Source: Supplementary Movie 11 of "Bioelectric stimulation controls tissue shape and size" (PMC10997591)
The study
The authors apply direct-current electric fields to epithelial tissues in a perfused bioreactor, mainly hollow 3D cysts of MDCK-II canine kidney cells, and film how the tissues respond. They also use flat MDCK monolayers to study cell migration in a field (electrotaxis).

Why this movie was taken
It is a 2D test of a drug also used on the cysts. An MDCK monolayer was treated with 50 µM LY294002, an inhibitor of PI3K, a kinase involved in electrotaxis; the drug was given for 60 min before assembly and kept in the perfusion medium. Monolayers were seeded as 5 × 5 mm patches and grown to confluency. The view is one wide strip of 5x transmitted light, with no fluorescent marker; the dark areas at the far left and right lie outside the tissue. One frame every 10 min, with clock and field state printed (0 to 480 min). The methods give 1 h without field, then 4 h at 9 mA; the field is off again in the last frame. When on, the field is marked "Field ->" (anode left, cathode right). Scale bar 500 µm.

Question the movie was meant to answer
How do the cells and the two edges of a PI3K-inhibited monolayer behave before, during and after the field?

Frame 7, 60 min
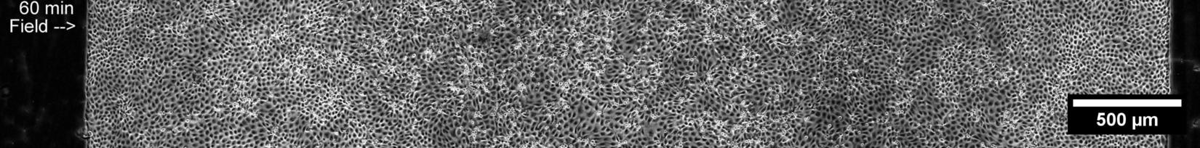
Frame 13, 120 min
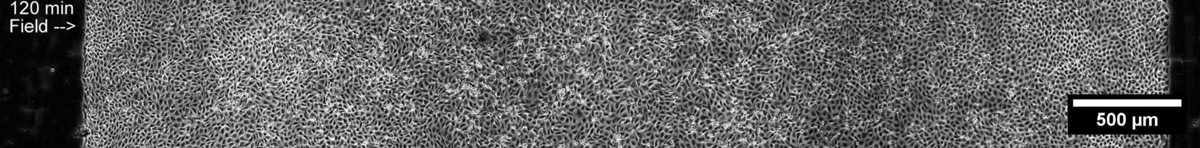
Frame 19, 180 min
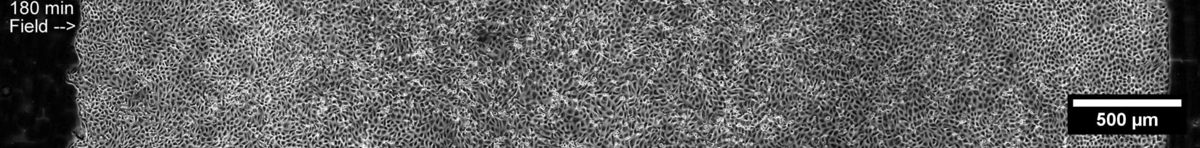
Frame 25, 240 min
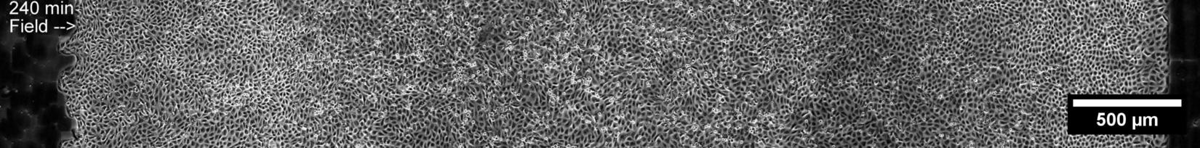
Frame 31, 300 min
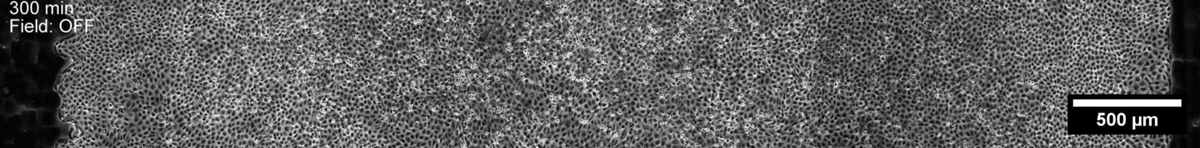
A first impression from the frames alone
LY294002-treated sheet migrates toward the anode, gets faster over 3 h of field, and brakes when the field stops. Seen: before the field, cells shuffle without a shared direction. Within about 20 min of switch-on, patches drift toward the anode, and the cathode-side half rises from about 30 to 35-50 µm/h by the third hour (notes). Speed falls to about a third by 270 min. Known: untreated MDCK sheets normally go to the cathode, and PI3K inhibition can redirect fish keratocytes to the anode. Inference: field sensing persists, and a hidden anode-directed pathway (perhaps Rho/myosin) sets the front. The continued speeding up suggests slow recruitment of polarity or gradual unjamming rather than adaptation. Field and outward spreading push the same way at the anode-facing border, so the cathode-side interior is the cleaner evidence.

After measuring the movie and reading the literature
Drug-reversed cell sheet: only rear half runs
With PI3K blocked, a kidney cell sheet crawls toward the positive electrode as the authors report, but in this one sheet the rear (cathode-side) half does most of the moving and is fastest in the last hour of field, while much of the front half nearly stalls.

A confluent MDCK sheet normally crawls toward the cathode. The authors used this movie to show that 50 µM LY294002 turns it round, and their text and caption say so. The reversal is not new. What follows concerns one sheet, with no replicate, matched control or polarity reversal available.

The direction is secure. Velocimetry that recovers known shifts within 1 µm/h finds no net motion in the cathode half before the field. At 180-240 min all 24 of its 24 columns move to the anode faster than 20 µm/h. The mean reaches 33 µm/h at 90-120 min and 40 in the last hour, then falls to 10 by 260-280 min. Braking occurs in 24 of 24 columns and matches the printed field, which lasts about 3 h rather than the 4 h of Methods.

Three parts of the claim shrink. First, the sheet does not move as a whole: in the anode half only 5 of 24 columns pass 20 µm/h. Second, the speeding up is uneven: 17 of 24 cathode columns are faster in the last hour than at 90-120 min, or 21 of 24 measured relative to the front third. A dip at 120-150 min may be registration, and 12 of 24 columns are slower in the final half hour, so the response has levelled off. Third, gradual speeding up is no sign of the drug. In the untreated sheet with domes, which goes to the cathode in 50 of 50 windows, 47 of 50 are also faster at 180-240 than at 90-120 min.

The remaining contrast is fading. Under constant field the untreated sheet drops from 27.6 to 18.9 µm/h by its third hour and 13.4 by its fourth; 49 of 50 windows slow. Only 9 of 24 treated rear columns slow over the same comparison. Cell line, culture, density and position differ, so this is a lead.

After switch-off parts of the front drift back toward the cathode, but the excess over each column's own baseline is small, and 9 of 24 pass both baselines. Cell counts show no compression. A stalled, compressed and recoiling front is therefore inferred, not shown.

The interpretation is partly supported. Response to the field survives the drug. PI3K loss is not separated from off-target action, and nothing here tests Rho, myosin, polarity recruitment or unjamming. Published untreated sheets already show fast braking, regional differences and edge recoil. Overall: a known reversal with unplotted kinetics, a new case of a known kind.

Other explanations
1. Stage drift or registration: rejected for the main motion (ends move differently; debris shows no comparable drift); open for the 120-150 min dip. 3%.
2. Perfusion flow: motion follows the field label on and off. 3%.
3. Free-edge spreading: explains the anode border, which keeps advancing after switch-off, not the cathode-side interior, which moves away from its nearest edge. 2%.
4. Off-target LY action rather than PI3K: not excluded (established knowledge: LY294002 has other targets). 35%.
5. Ordinary slow build-up shared with untreated sheets, rather than drug-specific polarity recruitment or unjamming: favoured by a check. 60%.
6. Missing fade due to cell line, density, domes, position or the shorter 3 h field rather than drug: not excluded. 80% together.
7. Front stall due to density: quarter 1 is densest (878-921 counts), but quarter 4 is nearly as dense (810-850) and fast. 20%.

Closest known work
Nearest: PMC8962779, Wolf 2022 (opened in passages). Untreated MDCK, 1 h off and 3 h on: edges compete with the command, trailing and side edges recoil, speed drops fast, direction lingers in the bulk. Same: fast braking, residual drift, regional differences. Left as new: these kinetics for an LY-reversed sheet, with a stalled front extending to about half the strip; one sheet.

PMC10997591 (opened): same movie; reversal stated, kinetics not given.

PMC10925272 (opened in passages): models the Wolf data; bulk fastest, edges slower, all slow during field, trailing and top edges undershoot.

PMC10896364 (opened in passages): excitation-adaptation model; response wanes under constant field.

PMC6036678 (opened in passages): review; PI3K and cGMP steer Dictyostelium to cathode or anode.

PMC13440421 (opened in passages): same type of platform; no LY reversal in passages read.

PMC8307614 (not opened, abstract only): strongly adhesive skin sheets resist electrotaxis.

The keratocyte reversal papers (source refs 90, 91) were not found, so not opened.

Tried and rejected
Whole-sheet migration: rejected (5 of 24 anode-half columns above 20 µm/h). Steady or continuing acceleration: rejected (12 of 24 cathode columns slower in the last half hour). Speeding up as a drug signature: rejected (untreated, 47 of 50 windows also faster). Strong recoil: downgraded (9 of 24 pass both baselines). Cell-count compression: not seen. Image anisotropy: small change in every quarter, uninformative. Debris: too noisy to settle the dip. Movie 15: jumps near switch-on look like refocus or registration. Correction to my first draft: the untreated speeds in a check were coarse because my script used whole-pixel steps; they are replaced by the sub-pixel rerun in a check.

